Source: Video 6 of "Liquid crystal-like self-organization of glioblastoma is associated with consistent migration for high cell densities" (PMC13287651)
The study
The authors film established (LN229, U138) and primary (GBM4, GBM10) human glioblastoma cells in culture and test how cell divisions, cell density gradients and overall cell density relate to migration and to the arrangement of cells.

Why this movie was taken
It belongs to the confluent monolayer assay. GBM4 cells, a primary line from a patient biopsy, were seeded densely (450,000 per well, 12-well plate) and filmed from 24 h later at 37 °C and 5% CO2. No drug treatment is stated for it. Single-panel phase contrast; no fluorescent marker, grey levels are optical contrast only. In the assay, images were taken every 3 min for 60 h; the interval between movie frames is not stated. The analysed field is about 0.29 mm². No clock or scale bar is visible in the frames supplied.

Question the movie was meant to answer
How do cells in a confluent layer move, and does their arrangement or orientation relative to one another change over time or not?

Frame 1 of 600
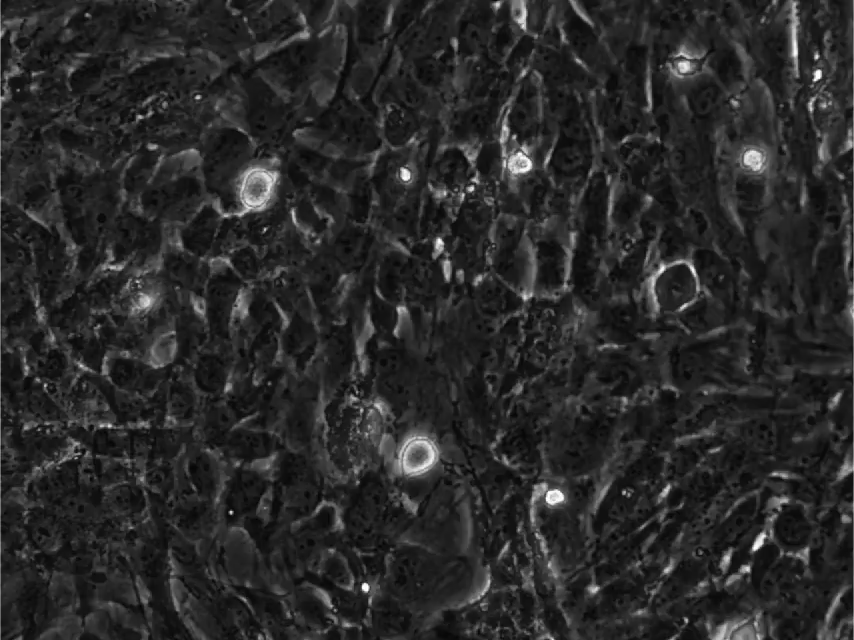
These GBM4 cells, a primary line from a patient's glioblastoma, have closed into a nearly gap-free layer in which each cell's shape and path are limited by its neighbours. A migrating glioma cell normally pushes out an actin-driven protrusion, grips the substrate through integrin adhesions and pulls its rear forward with myosin. In other spindle-shaped cells, crowding makes elongated neighbours line up side by side, forming aligned domains that meet at mismatched borders. The experiment asks whether cells still move when no free space is left, and whether their mutual orientation is kept or reshuffled.

The layer already has local order but no single direction. Long, narrow cells run roughly parallel in the upper right region and lie obliquely in the lower right, while broader, polygonal cells with mixed orientations occupy much of the left and centre. A few large cells have rounded up and become strongly refractile; they are probably entering mitosis, though a loosening or dying cell can look the same, and only a later split would decide. The smaller, very bright bodies are more likely dead cells or fragments lying on the layer. One frame cannot show movement, so this arrangement is the reference for what follows.

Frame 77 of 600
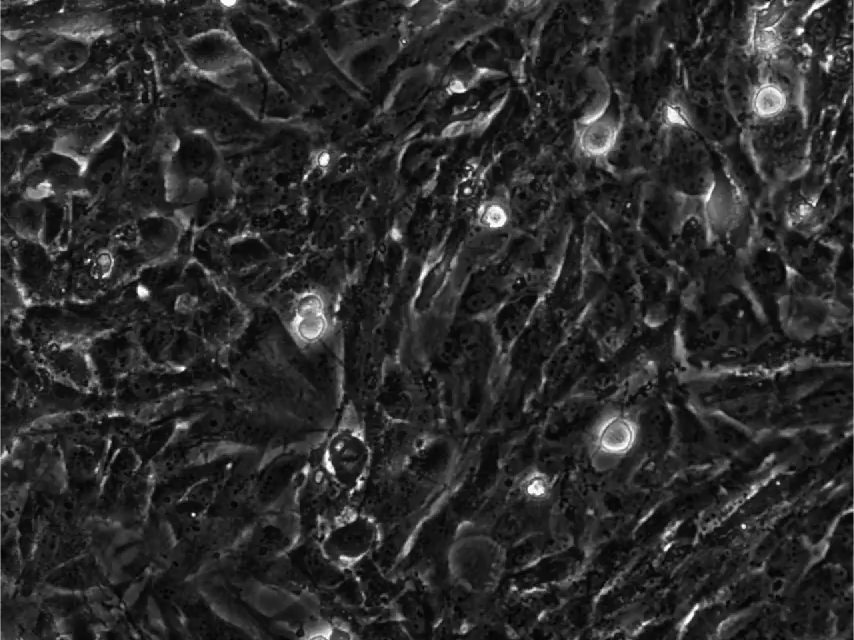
The layer stays crowded but fluid: GBM4 cells keep exchanging neighbours and changing shape, so confluence has not jammed them. Displacements along the local cell axis exceed those across it by roughly a third to a half, which supports each cell sliding along its neighbours' long axes, probably the path of least resistance. Patches of cells run one way along that axis while adjoining patches run the opposite way, in roughly equal shares, but the pattern is redrawn within about 30 frames, so no lasting streams exist yet.

The lower right cells keep their slanted, parallel order and the left side stays more polygonal; order across the whole field has not grown since the start. Division adds to the reshuffling. The large rounded cells of the first frame have gone, many others have rounded up and respread elsewhere, and a tightly joined refractile pair left of centre is probably late cytokinesis. This supports mitosis as the cause of most rounding. By contrast, several small bright bodies have stayed refractile throughout while shifting in different directions, which fits dead cells or fragments carried by the moving layer rather than stage drift.

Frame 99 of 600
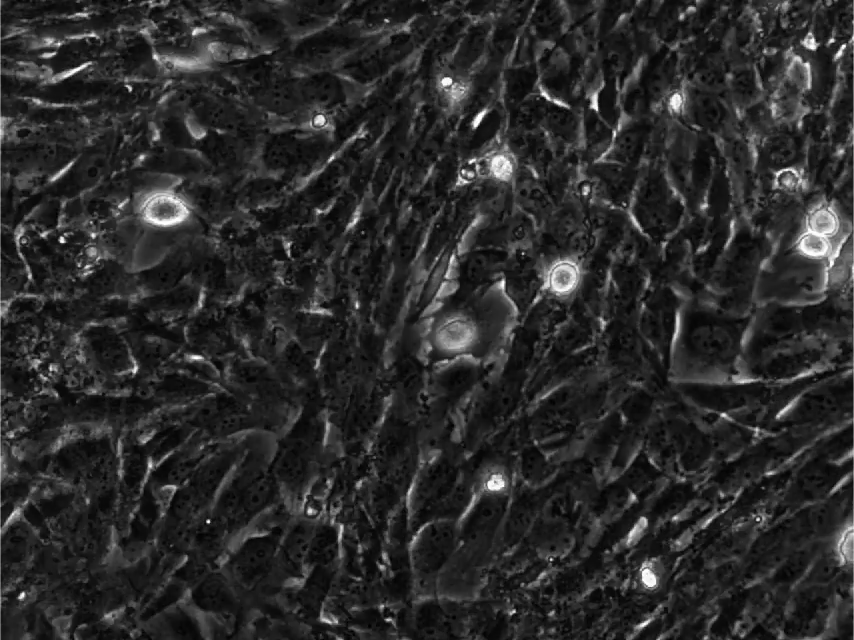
Division is the fastest remodelling in the layer, and each one disturbs local order only briefly. The tight pair seen left of centre soon flattened, which supports late cytokinesis. In the upper right, two rounded cells split within about four frames. A spread neighbour then rounded, divided, and by frame 88 its daughters had re-elongated side by side, apparently parallel to surrounding cells. Another cell farther right stayed round longer before splitting into the pair now visible.

In other cells, mitotic rounding comes from loosened adhesions and cortical actomyosin tension, with daughters respreading after cytokinesis; that probably applies here. Crowded neighbours may guide the daughters' new axis, so division swaps positions while roughly keeping orientation.

Around these events, the oblique domains in the centre and lower right persist. A broad central cell is now retracting around a refractile centre, probably entering mitosis. The small bright bodies that persist without splitting remain better explained as dead cells or debris.

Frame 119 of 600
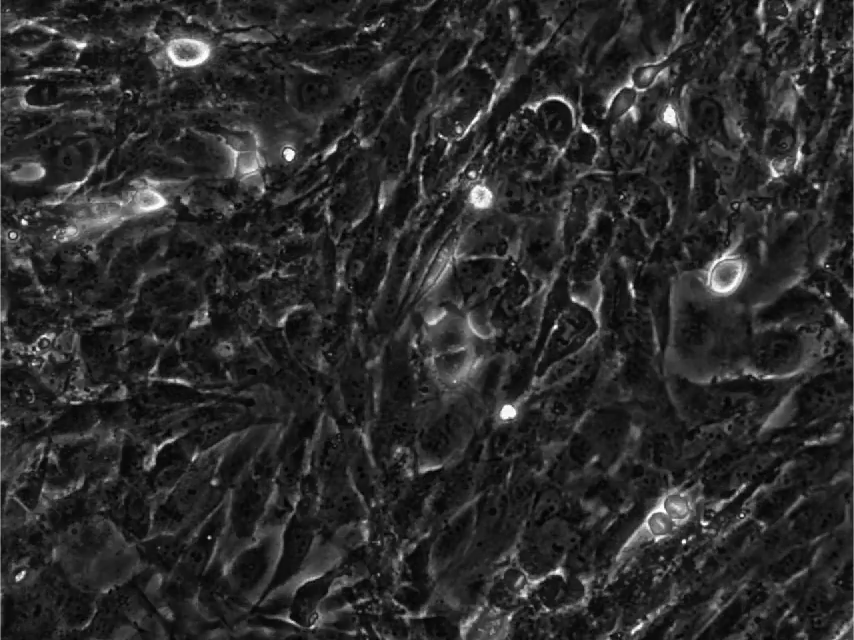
Division now places daughters along the local cell axis, so the layer gains cells while its order begins to build. The rounded cell right of centre splits by frame 102, and within a few frames its daughters draw out end to end into thin spindles parallel to their oblique neighbours. Pairs in the upper right and lower right also separate along the local slant. Probably the mother's shape before rounding, remembered through residual adhesions and retraction fibres, orients the spindle, while neighbours confine the respreading daughters; chance alignment cannot be excluded from these few cases.

The broad central cell confirms the mitosis suspected earlier: it is round by frame 102, splits by 112, and its daughters have flattened by 119, still meeting at a shared border. They stay broad, so daughter shape may reflect the parent or the space it occupied. If the movie spans 60 h, rounding to cleavage took about an hour. The lower right domain keeps its slant, the upper left cells now lie close to horizontal, and the lower left cells start to share an oblique direction, so the once mixed left side is acquiring order.

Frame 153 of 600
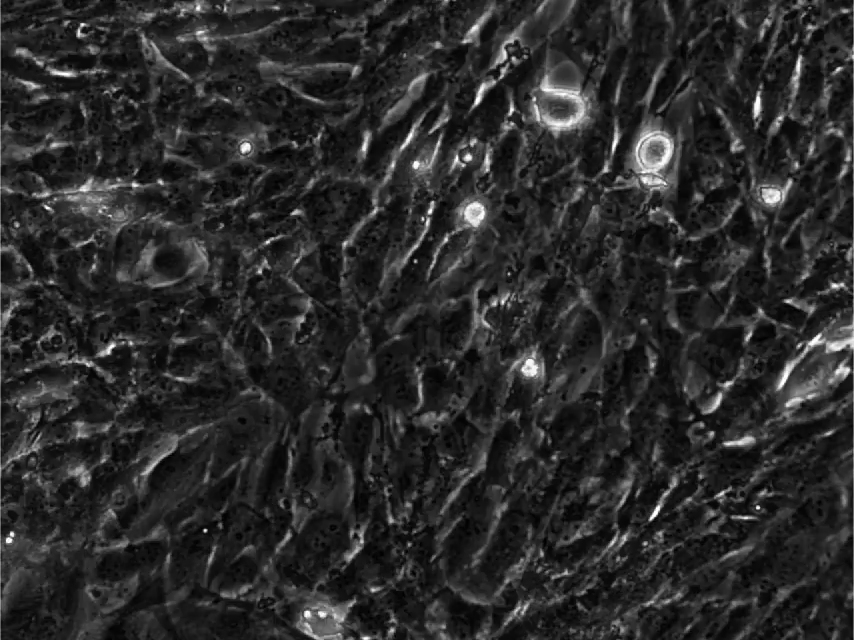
The layer keeps renewing its cells while neighbouring bands of cells slide past one another in opposite directions. Around the upper centre, cells run down the steep local axis while cells to their left and in the middle of the field run the other way. Sliding in both directions lets elongated cells travel without opening space, and it keeps them parallel, so movement and alignment can reinforce each other.

Division continues within this motion. At the upper left, the rounded cell cleaves by frame 125 and by 130 its daughters lie flat along the horizontal cells around them. The rounded cell at the right gives a pair drawn out steeply by 125. Just below, another cell is round at 130, paired at 136 and no longer refractile by 142, so daughters probably re-adhere soon after cleavage. The broad, flat cell beside it narrows and can no longer be picked out by 142, as smaller cells occupy its place; neighbours probably squeezed or overlapped it.

Neighbouring domains still differ in direction: horizontal at the upper left, steep at the upper centre, oblique at the lower right. Cells at the lower left fan out from a meeting point near the centre, so this mismatch outlasts the turnover around it. Two newly rounded cells at the upper right are probably entering mitosis.

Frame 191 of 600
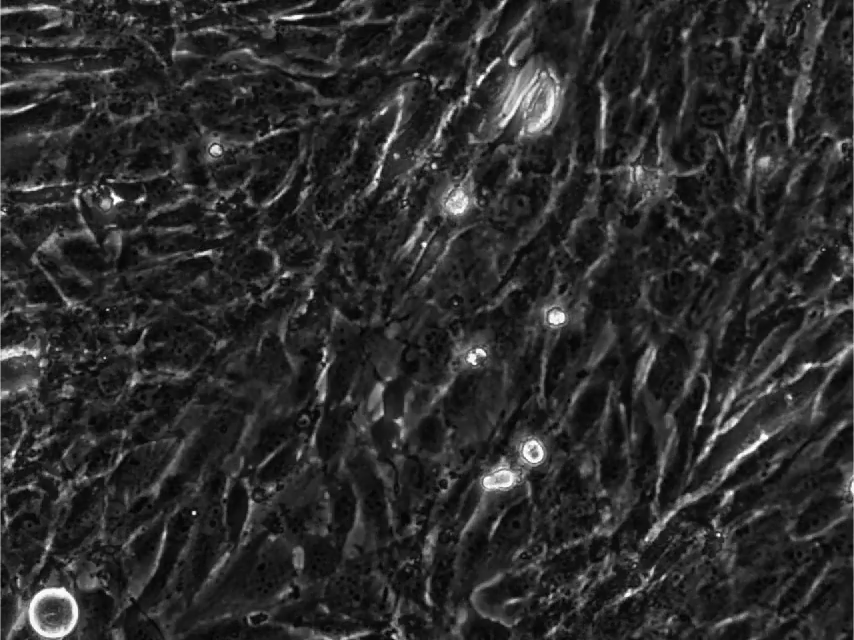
The layer now loses cells as well as gaining them, and its alignment still sharpens. Directions are horizontal at the upper left, steep at the upper centre and oblique at the lower right, and cells within each domain match their neighbours better than at any earlier point, so turnover is not scrambling order. Movement has slowed by about a third since the start, as expected if packing tightens.

Near the centre, a granular, blebbed-looking cell compacts by frame 172 and shrinks to a fragmented remnant, which fits apoptosis. Below it, two tapered, joined cells retract by frame 178 into compact refractile bodies smaller than mitotic cells. They have not respread, so they are probably dying too, though slow respreading after division remains possible.

Of the two upper right cells suspected of entering mitosis, one stays round until about 182 and cleaves at 184 across the steep local axis, yet by 191 both daughters lengthen along it, so respreading can restore an axis that division did not follow. The other is no longer round by 159, its split unseen. If the movie spans 60 h, the first took about three hours, so the earlier one-hour estimate is not general. Faster divisions occur at the lower right and left of centre by 188. A very large lower left cell, round since about 172, has not cleaved; its mitosis may be delayed.

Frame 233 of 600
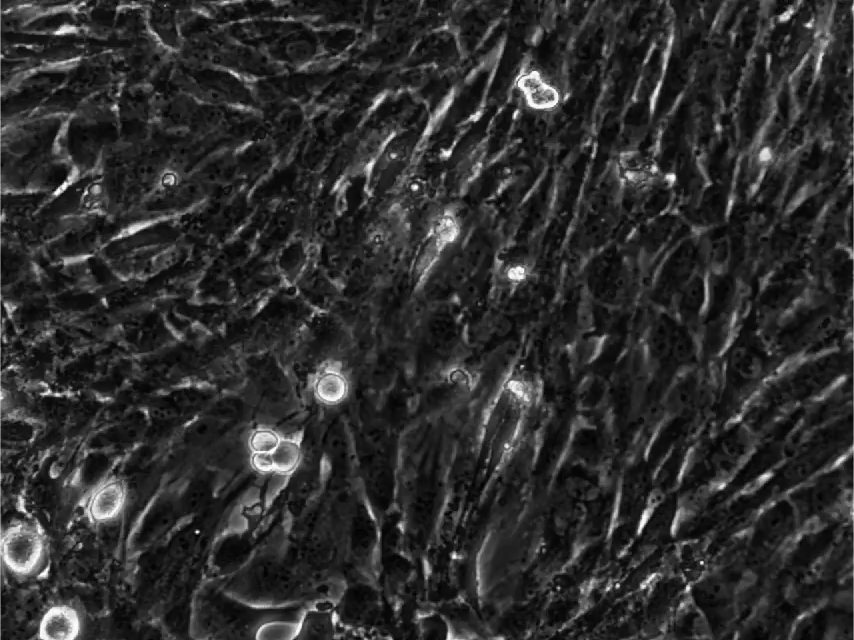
Rounding is now clustered in the previously quieter lower left, while death clears cells elsewhere. By frame 233 several large cells there and left of centre are newly round, probably entering mitosis. Three rounded bodies touch in one cluster; this could be a tripolar division, which occurs in chromosomally unstable tumour cells, or a normal pair beside another cell.

Other divisions finish fast: a lower right pair lies along the local slant at frame 212 and is flat by 219. The very large lower left cell stays smooth and round through 213, then turns granular within one frame and breaks into blebs by 217 without a clear cleavage, so death after mitotic arrest is probable. A rounded body occupies the same border region from 226, so violent blebbing with recovery cannot be excluded.

At the upper centre, the slow division ends with unequal fates. One daughter re-rounds by 195, is lobed and granular by 202 and remains compact through 233, probably dying. The rounded cell beside it at 198 is probably a neighbour, because it splits by 202 and is flat by 205. Prolonged mitosis may have damaged the first cell's progeny. The two compact bodies below the centre fragment by 205 and fade against a spindle cell, which strengthens apoptosis; a neighbour may be engulfing the debris.

The upper-right steep and lower-right oblique domains persist.

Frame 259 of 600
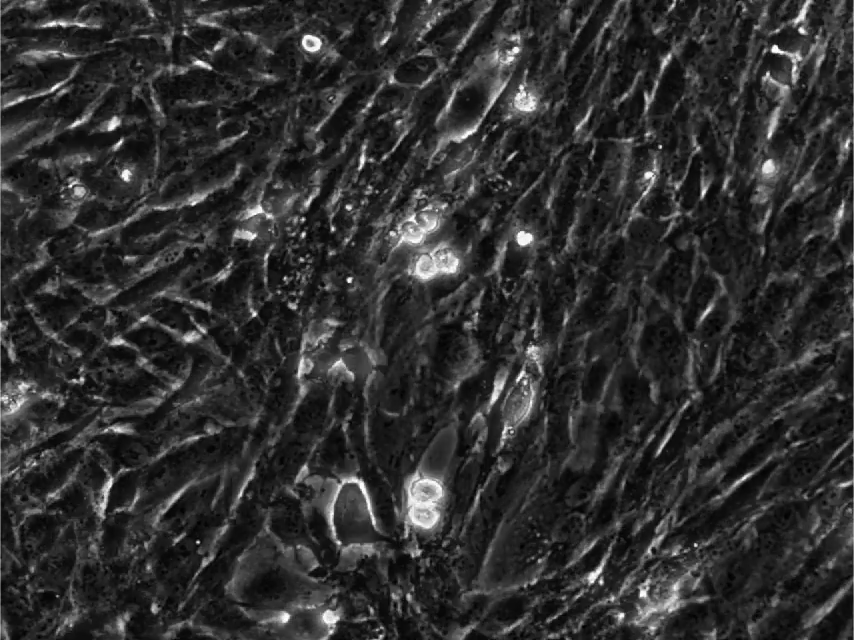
The burst of rounding resolves mostly as cells flatten back into the layer, with divisions rapidly followed by respreading. The round cell left of centre is a pair by frame 237 and flat by 242. The three-body cluster also respreads by 242, so its members survive at first, though tripolar division remains unproven. The round cell at the bottom left flattens around 250 without a visible cleavage.

Below the centre, a long, steep cell retracts at frame 246, is round by 255 and has split along its former long axis by 259, supporting shape-guided spindle orientation. Smooth areas beside it and its newly retracting neighbour are probably space briefly vacated by retraction, where neighbours could move in.

The compact upper-centre body abruptly turns granular by 242 and shrinks to a remnant, strengthening the case for death. Lobed bodies near the centre stay refractile far longer than respreading daughters, so they may be dying too. The upper-right steep and lower-right oblique domains persist throughout.

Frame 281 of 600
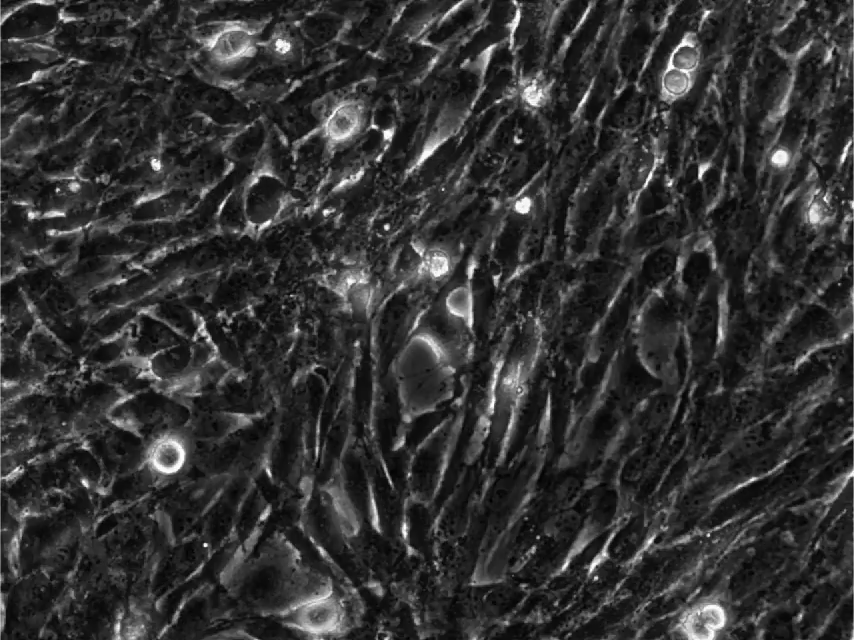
Paired daughters settle into the layer by sliding past each other, so the way a cell divides does not fix how its progeny end up. Below the centre, the retracting neighbour was indeed entering mitosis: it is round by frame 263, split along its steep former axis by 266, and by 270 its daughters lie flank to flank across a steep border. The pair beside it also goes from stacked to side by side. This qualifies the earlier end-to-end pattern. Respreading between crowded neighbours probably drives the sliding, and the daughters still fit the local direction.

Near the centre, the lobed bodies are cleared in turn. The upper group is gone by 263, then one of the lower two dims from 270, leaving a single granular remnant by 281. Apoptosis followed by lysis or engulfment fits best.

Division continues: new pairs appear at the upper right, along its steep axis, and lower right, while a lower left cell has just rounded. A broad central cell is retracting, perhaps next. The main domains persist.

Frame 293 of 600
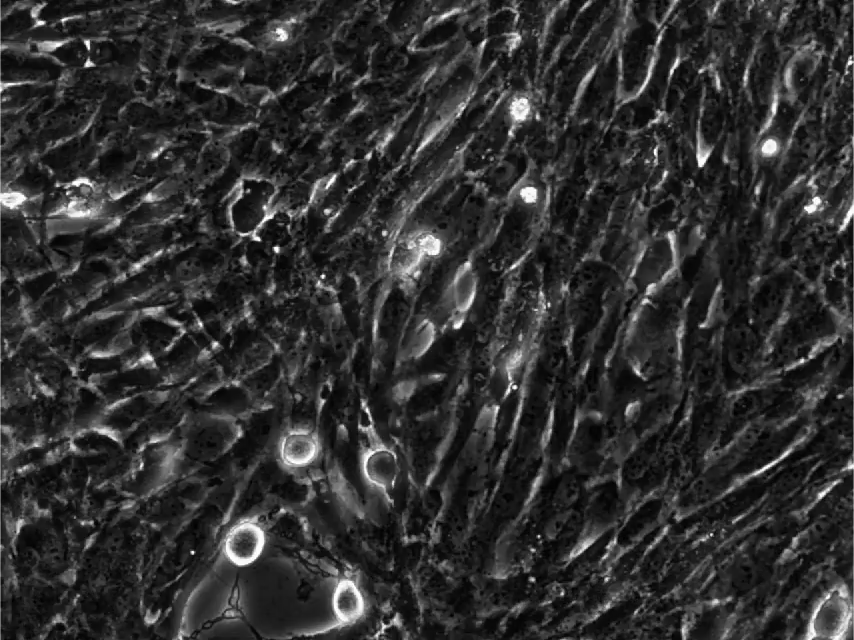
Rounding for division now briefly breaks confluence, and the layer can reseal the space within a few frames. At the centre, the retracting cell narrows to a bridge between two smooth areas, which makes these more likely exposed substrate than cell body. It rounds by frame 287, splits, and its daughters respread as the gaps shrink to slivers by 293; probably both daughters and neighbours advance lamellipodia into the freed space.

The lower left gap is still open. One cell beside it has stayed round since about 285, and another retracts at 291 and is round by 293. Fine branching strands crossing the gap are probably retraction fibres, the anchors thought to preserve the mother's axis.

The lower left cell that had rounded by frame 281 cleaves by 287 and its daughters are flat by 293. Two steep, elongated cells above the gap round almost together, trailing thin tails, and are probably entering mitosis. Chance or shared cell-cycle timing could explain this clustering. The main oblique and steep domains persist.

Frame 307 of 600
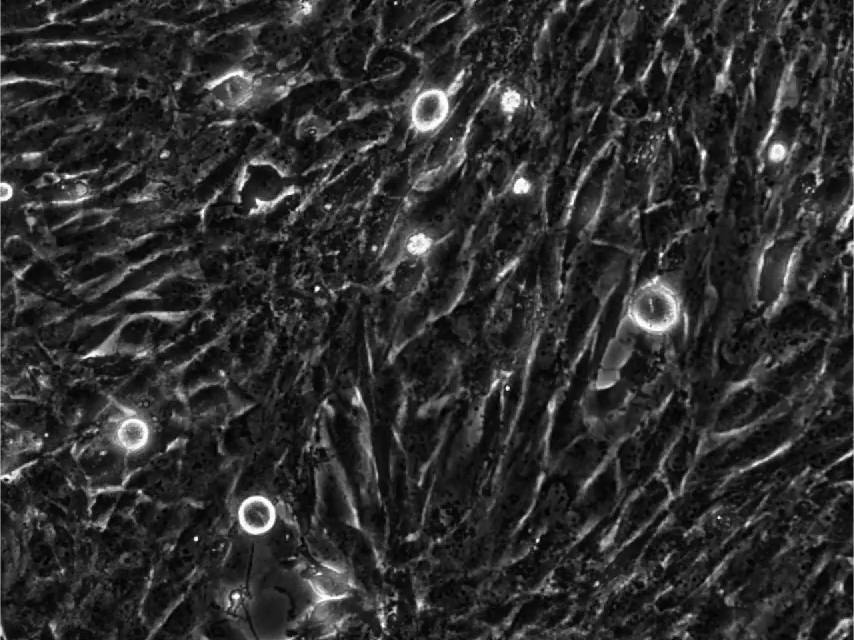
Mitosis keeps opening temporary spaces, and the layer closes them again before its order is lost. Right of centre, a broad cell retracts by frame 298 and rounds by 302, exposing substrate below it. At the far end of this gap another cell rounds at 302 and splits at 303, and by 305 its daughters stretch through the space, leaving slivers by 307. New daughters therefore do much of the filling while the first cell is still round. A thin line inside that cell is probably the metaphase plate, which supports mitosis as the cause of rounding. The plate lies roughly along the steep local axis; unless the spindle turns, cleavage would cross that axis, a test of the shape-memory idea.

At the lower left gap, the right-hand cell pinches by frame 300 and its daughters flatten into the space by 305, while its partner stays round. The two steep cells above respread into slender shapes by 298; one probably split at 295, but the other's cleavage is unclear. New cells round at the left and upper centre, the latter trailing a tail along its slant. The domains persist.

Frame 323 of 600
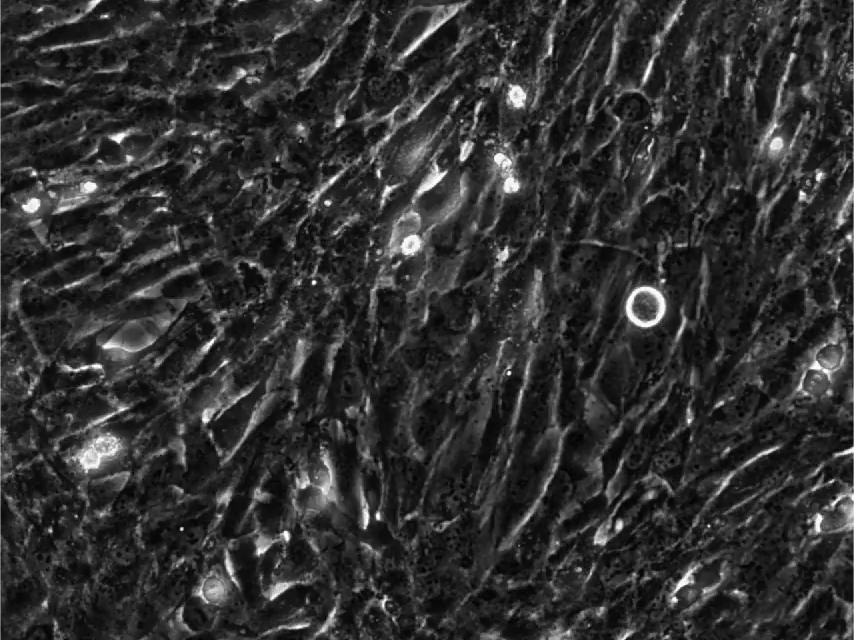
Division has become widespread across the layer, and its axis usually follows the local direction. Pairs at the far right and upper right (frames 310 and 312) separate steeply, while one at the upper left (320) lies nearly horizontal like the cells around it. The upper-centre cell with a tail, round since about 300, cleaves at 313 along its own slant, and its daughters elongate in that direction by 318; this fits guidance by the anchored tail. Most daughters lose their refractile rims within two or three frames, so respreading is much faster than the most prolonged rounding.

At the lower left gap, the remaining round cell cleaves at 309, and by 314 its two daughters have spread into most of the space. Division thus supplies cells for closing the gap it helped open.

The round cell right of centre has still not divided. Its plate-like line turns from steep to oblique by 310, suggesting that the spindle rotates or tilts; this weakens the prediction of cross-axis cleavage. An active spindle checkpoint could explain the delay. Beside an older corpse at the upper centre, a small cell turns compact and very bright at 313 and is lobed by 322, probably dying. The main domains persist.

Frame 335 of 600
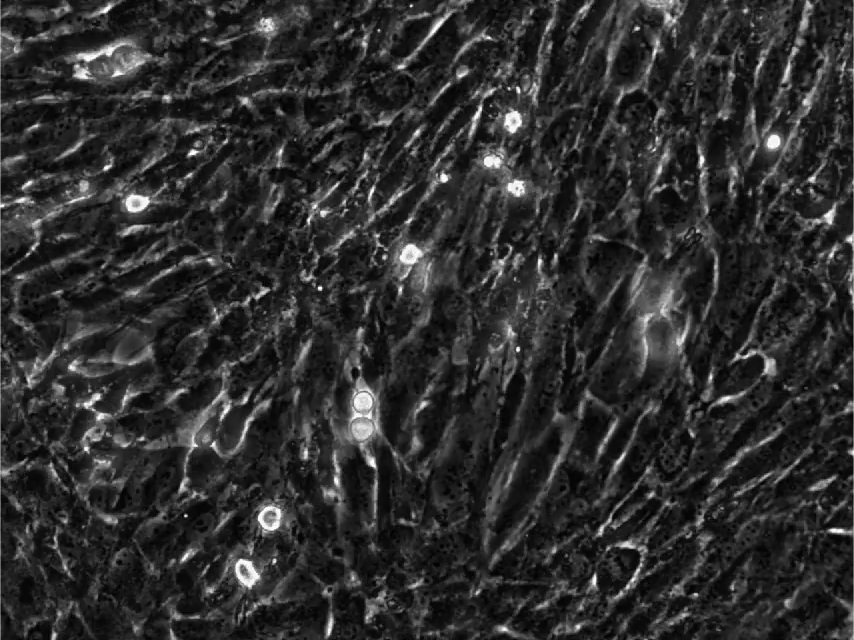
The delayed cell right of centre finally divides, and it does so close to the steep local axis. It is still round at frame 325, elongates by 327, is two-lobed by 329, and its daughters are flattening by 335. Cross-axis cleavage, which the plate-like line first suggested, did not happen, so the spindle probably turned before anaphase. The long hold followed by quick cleavage fits a checkpoint delay, though phase contrast cannot show its cause.

A spindle-shaped cell below the centre gives clearer support for shape guidance. It never fully rounds, keeping tapered ends; by 333 a probable metaphase plate lies across its long axis, and by 335 two daughters sit along that axis. Neighbours may help confine it.

On the left, two nearby cells divide in succession, forming pairs at 327–329 and 331 that flatten by 335. Just below them, a round cell breaks abruptly into bright granules at 323 and fades by 335, which fits death rather than respreading. In the former lower left gap, two spread cells contract together between 326 and 330 into compact refractile bodies. They lie where the gap cell's daughters had settled, so they are probably those sisters, and their shared, late contraction leans toward death. The main domains persist.

